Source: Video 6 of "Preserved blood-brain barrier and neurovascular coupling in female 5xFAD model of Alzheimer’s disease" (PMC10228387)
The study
The authors use two-photon microscopy through a cranial window over the somatosensory barrel cortex of anaesthetised adult female mice. They compare 5xFAD mice, an amyloid-β model of Alzheimer's disease, with wild-type littermates, testing blood-brain barrier function and the coupling of blood flow to neuronal activity.

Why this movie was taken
It is part of the test of paracellular permeability, meaning passage between brain endothelial cells. Sodium fluorescein (NaFluo, 376 Da), a small fluorescent tracer, was injected into the bloodstream as a single intra-arterial bolus. Grey level shows fluorescence recorded at 489–531 nm with 800 nm excitation; brighter means more signal, mainly NaFluo, though tissue autofluorescence may contribute. Z-stacks containing vessels and brain parenchyma were taken every 3 min. There is one panel; the printed clock, relative to injection, runs from 0 to 42 min. Scale bar 50 µm. The caption does not give the genotype, the depth, or whether frames are single planes or projections.

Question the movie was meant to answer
How is the tracer signal distributed between blood vessels and brain parenchyma, and does this change over time after injection?

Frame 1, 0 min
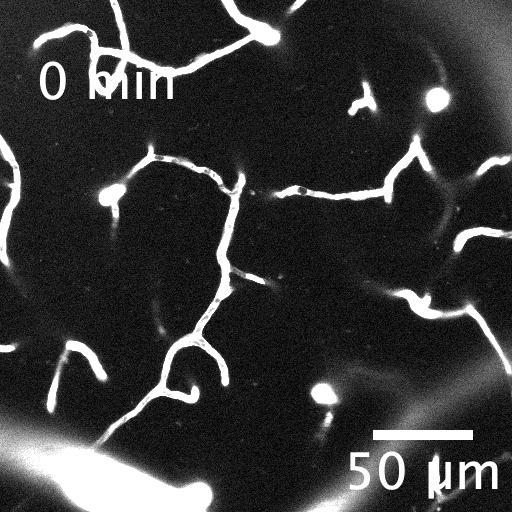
The barrel cortex is fed here by a branching capillary bed linked to larger vessels, and the endothelium of these vessels forms the blood-brain barrier. In healthy brain, tight junctions seal neighbouring endothelial cells and transcytosis is low, with pericytes and astrocyte endfeet helping to maintain both. Small polar solutes such as NaFluo therefore cross slowly, and because the tracer is only 376 Da, even modest loosening of the junctions should let it into the interstitial space. The experiment asks whether the parenchyma gains signal while plasma NaFluo falls, as the kidneys and other tissues remove it.

At clock 0 the bolus has already filled the plasma: capillary lumens and the wide vessel at the lower left are bright, many of them saturated, so their true concentration can't be read. Dark gaps within several capillaries are probably blood cells, mostly erythrocytes, which displace the labelled plasma. Round bright profiles are probably vessels running steeply through the imaged depth, and apparent dead ends are likely capillaries leaving it. The parenchyma is nearly black right up to the capillary walls, so little tracer has visibly crossed. The broad haze near the field's edges more likely comes from large out-of-focus vessels than from leakage.

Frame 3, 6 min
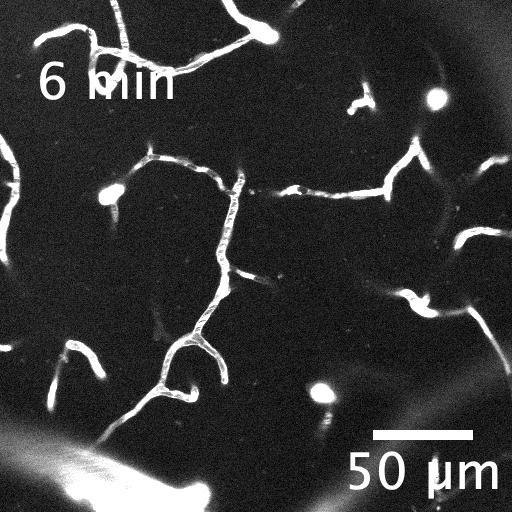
Plasma NaFluo is falling while the endothelium still holds most of what remains inside the vessels. By 3 min several capillaries have dropped below saturation, and by 6 min more have, along with part of the wide vessel. The early loss probably reflects mixing of the bolus and escape into body tissues with leakier capillaries, plus renal clearance; bleaching is unlikely to dominate because flowing blood keeps replacing the dye.

With less saturation, blood cells show up as dark bands and slanted stripes along the central capillary, the stripes probably drawn by cells moving during the scan. At its branch points, brighter plasma lines the wall around a darker, cell-rich core. Their changing pattern indicates that these capillaries remain perfused.

The parenchyma has probably begun to take up tracer already. Its signal is still very low, but between the capillaries it rises by over a quarter from 0 to 6 min, in equal small steps at 3 and 6 min, although scattered plasma light should be falling. Tissue beside the capillaries gains no more than tissue farther away, so no vessel has a leak halo. A molecule this small should spread between capillaries within seconds, so a local source would be hard to see. The haze at the field's edges dims along with the plasma, which supports out-of-focus vessels over leaked tracer.

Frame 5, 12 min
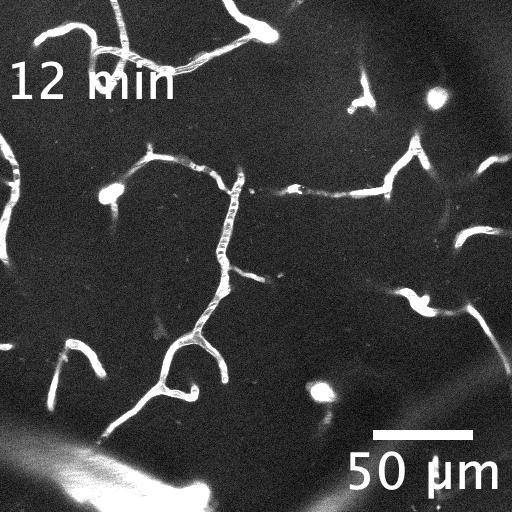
NaFluo keeps building up in the brain's interstitial space as the plasma loses it. Between 6 and 12 min the parenchyma between capillaries brightens by roughly another third, from near black to dark grey, faster than in the first 6 min, while the wide vessel, two of the round vessel profiles and the out-of-focus haze dim. Scattered light from plasma should fall with the plasma, so these opposite trends favour slow passage across the endothelium, although a shift in detector offset or display scaling could look similar.

The rise is diffuse, with no halo marking a leaky vessel, as expected if tracer spreads quickly between capillaries and blurs its sources. The tracer could also have entered outside this field, and the route, between or through endothelial cells, isn't resolved.

Changing blood-cell stripes in the central and upper capillaries show that perfusion continues, so plasma keeps supplying tracer to the barrier.

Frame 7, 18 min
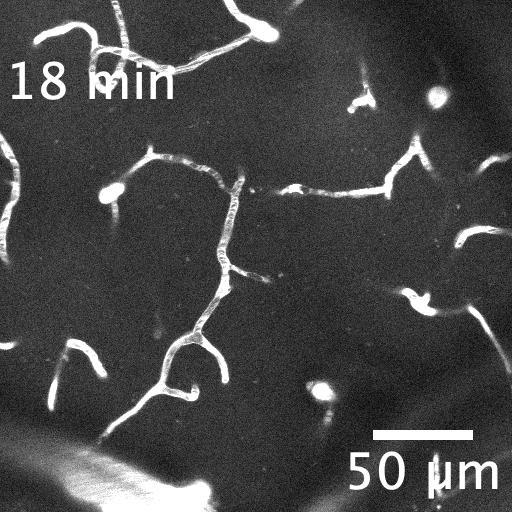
NaFluo keeps building up in the interstitial space as its plasma supply shrinks. The parenchyma brightens a little more by 15 min and again by 18 min, while plasma dims in the central and arching capillaries and the out-of-focus haze weakens. This stepwise rise makes a one-off offset shift less likely, though gradual baseline drift remains possible. Faint side vessels also change slightly, so a small depth shift may add to the local capillary dimming.

The endothelium still holds a steep gradient: plasma remains far brighter than tissue, with saturated lumens understating the difference. Because interstitial fluid fills only about a fifth of brain volume in other work, the grey parenchyma probably also understates the concentration outside the vessels. The level there reflects entry minus removal, perhaps by fluid drainage and organic-anion transporters, so it can't alone report junction leakiness.

Changing blood-cell patterns show that perfusion continues, and no vessel stands out as a local leak.

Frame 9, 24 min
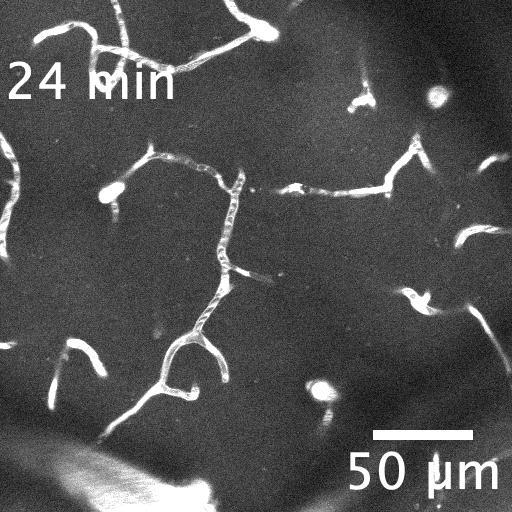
NaFluo keeps moving down its gradient from plasma into the interstitial space, slowly and without an abrupt barrier failure. The parenchyma brightens by another small step through 21 and 24 min, while the wide vessel and the round profile near the upper right dim. Most capillaries now change little, but their lumens are partly saturated and patterned by blood cells, so they report the plasma level poorly. A falling plasma level reduces the drive for entry, so continued accumulation suggests that entry still exceeds removal.

The rise is not uniform: tissue near the upper right corner and beside the large vessels stays darker, so its contrast with the central parenchyma grows. A detector offset should lift both equally, which weakens the baseline-drift explanation. The largest dark zones, at the upper right and lower right, lie where out-of-focus vessel haze glowed at 0 min. They are therefore probably shadowed by overlying vessels, whose blood absorbs and scatters light, rather than better-sealed tissue.

Blood cells remain distinct in the central capillary, and a bright plasma segment changes position in its side branch, consistent with continuing perfusion. There is still no focal leak.

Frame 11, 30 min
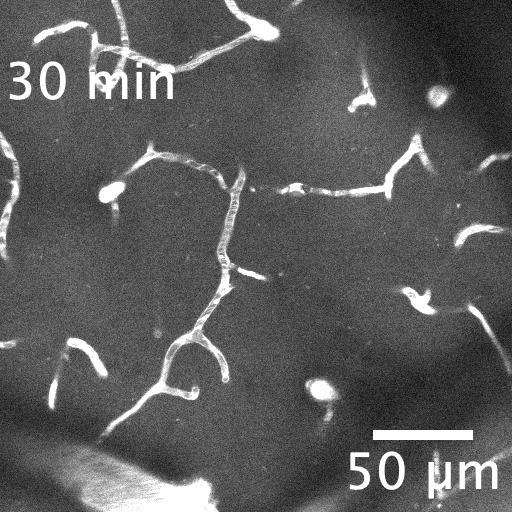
NaFluo entry into the parenchyma still outpaces its removal half an hour after the bolus, because the tissue between capillaries brightens by another small step through 27 and 30 min while the wide vessel dims further. The barrier is therefore still passing tracer, at a pace with no visible jump. Fluorescein binds plasma proteins, and its free fraction affects how much reaches the brain (PMC11621172), so the free tracer driving entry is probably less concentrated than the bright lumens imply.

The tissue gain remains broad and without halos, and the zones near large vessels stay dark, as expected from shadowing. A few compact spots are becoming slightly darker than the tissue around them. They could be cell bodies that exclude the tracer, but they are too few and faint to confirm that the signal is purely extracellular.

Capillary traffic continues: by 30 min bright plasma fills most of the central capillary's side branch, probably a cell-poor stretch, while the parent's cell bands become finer. That could reflect faster or differently spaced cells, and says nothing about leakiness.

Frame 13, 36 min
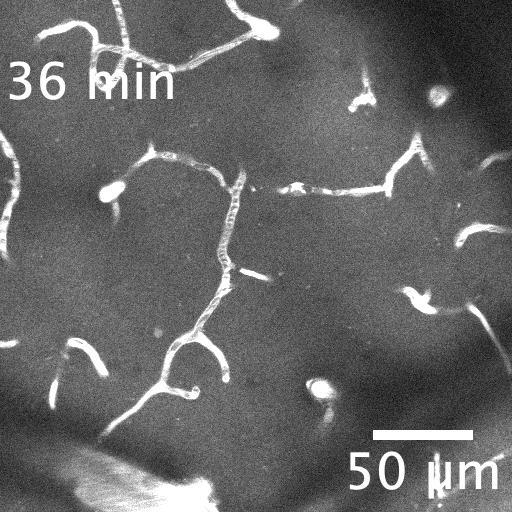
NaFluo is still accumulating in the interstitial space, with entry apparently ahead of removal even as the plasma supply wanes. Parenchyma between the capillaries brightens by another small step through 33 and 36 min, while the wide vessel and the round profile near the upper right dim a little, so the gradient across the endothelium narrows but remains steep.

The tissue now looks patchier, with dark zones beside large vessels and a faint one next to the bright round profile at left. That faint zone has gained about three-quarters as much as the central tissue, much the same fraction as at 18 and 30 min, as a fixed shadow would produce. Lower local permeability could also give a steady fraction, but tracer diffusion should smooth such differences. Tissue at the lower right corner, beyond the large dark band, is now brighter than the centre and pulling ahead. A changing shadow or depth could do this, as could faster local entry. No capillary gains a halo.

The central capillary's side branch stays filled with bright plasma at 30, 33 and 36 min, so the "cell-poor stretch" may be sustained plasma skimming, in which few erythrocytes enter a branch, or stalled plasma. The branch looked much the same at 3 min and had regained blood-cell gaps by 6 min, so a bright fill alone doesn't show a stall. Its apparent separation from the parent, and the brighter vessel at the lower right, may reflect a slight depth shift. Cell patterns elsewhere still change, so perfusion continues.

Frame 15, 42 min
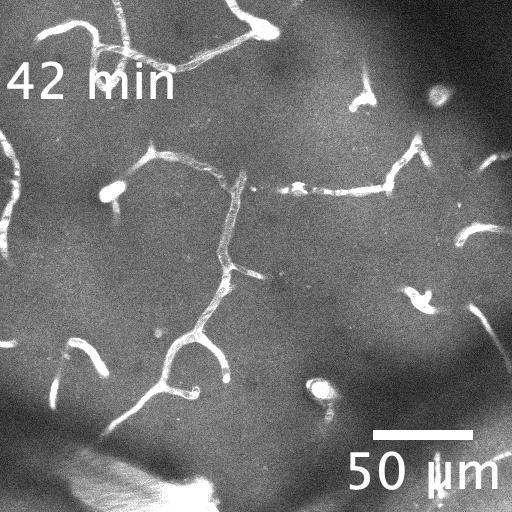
NaFluo is still entering the interstitial space faster than it is removed. The parenchyma brightens by 42 min as much as in each 6-min interval since 24 min, reaching between four and five times its starting signal, with no plateau. The wide vessel dims modestly again. Passive entry from falling plasma should slow, so free tracer at the barrier may have fallen less than this vessel suggests, or depth shift and tissue autofluorescence may add to the rise. Tissue remains dimmer than plasma, so the endothelium still restricts passage, and no capillary has developed a halo. The movie therefore fits slow, widespread entry rather than focal rupture. Because wild-type mice also accumulate NaFluo progressively over 30 min (PMC6877292), a rise alone can't show an abnormal barrier or a paracellular route.

The central capillary's side branch has probably regained blood-cell traffic: its bright plasma and dark gap at the mouth persist at 39 min, but by 42 min it joins the parent and is dimmer and mottled. A blood cell lodged at the mouth could explain both the gap and the cell-free plasma beyond it, but plasma skimming or a depth shift could look similar. Shifting cell patterns in the arching and central capillaries show that perfusion continues.

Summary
The endothelium of these cortical vessels separates plasma from brain interstitial fluid, and tracer in the tissue reflects entry across it minus removal. At 0 min NaFluo filled the plasma, saturating many lumens, while parenchyma stayed nearly black. By 6 min plasma had dimmed, probably through mixing, escape into other tissues and renal clearance, and tissue between the capillaries had already gained over a quarter in signal. Parenchyma then brightened at every time point through 42 min, reaching between four and five times its starting level without a plateau. The wide vessel dimmed throughout; capillaries dimmed mainly early, and several, partly saturated, later changed little or partly recovered. Opposite trends in tissue and the wide vessel favour slow accumulation, with entry exceeding removal. The rise did not slow as this vessel dimmed, so free plasma tracer may have fallen less than it suggests, or depth shift or autofluorescence may contribute. Plasma remained brighter than tissue, so the endothelium still restricted passage. No capillary developed a halo, although rapid diffusion could hide small leaks. Changing blood-cell patterns showed that much of the capillary bed stayed perfused and kept delivering tracer to the barrier.

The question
NaFluo signal is almost entirely vascular at 0 min and becomes shared between vessels and parenchyma, though vessels remain brighter. Comparing 0, 12, 24, 30 and 42 min shows this redistribution clearly. As evidence of barrier passage, the movie answers partly. Tissue near the upper right corner did not brighten while the centre did, which rules out a uniform detector offset as the main cause, but growing autofluorescence, display scaling or small depth shifts can't be excluded. Saturation and shadowing prevent reading true concentrations. The frames can't separate paracellular from transcellular entry, locate the entry site, or show whether this rate is abnormal without the genotype and a comparison animal; wild-type mice also accumulate NaFluo over 30 min (PMC6877292).

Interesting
1. Tissue signal became patchy from 24 to 42 min. The darkest parenchyma lies where out-of-focus vessel haze glowed at 0 min, so shadowing by overlying blood is likely; local perivascular clearance is possible but less likely. Tissue at the lower right corner instead rose fastest, ending about 40% brighter than the centre, through a changing shadow or depth, or faster entry. A uniformly expressed parenchymal fluorophore, imaged at the same depth, would separate these.

2. The central capillary's side branch held bright plasma from 30 to 39 min, with a dark gap at its mouth, then looked mottled and joined to its parent at 42 min. A transiently lodged cell could explain this, perhaps a leukocyte, as in capillary stalls reported in Alzheimer's models (PMC8754422). Confidence is low, because the branch looked much the same at 3 min and changed by 6 min, and depth shifts or plasma skimming could look similar. Fast line scans with leukocyte labelling would test it.

3. A crescent beside the lower round vessel appeared by 12 min and brightened steadily to 42 min, and a round body beside the central capillary did the same, both gaining on the surrounding tissue while the wide vessel dimmed. They could be small vessels drifting into focus, or tracer gathering in a vessel wall, perivascular space or perivascular cell. Confidence is low. Co-injected large dextran and a vessel-wall label would distinguish these.

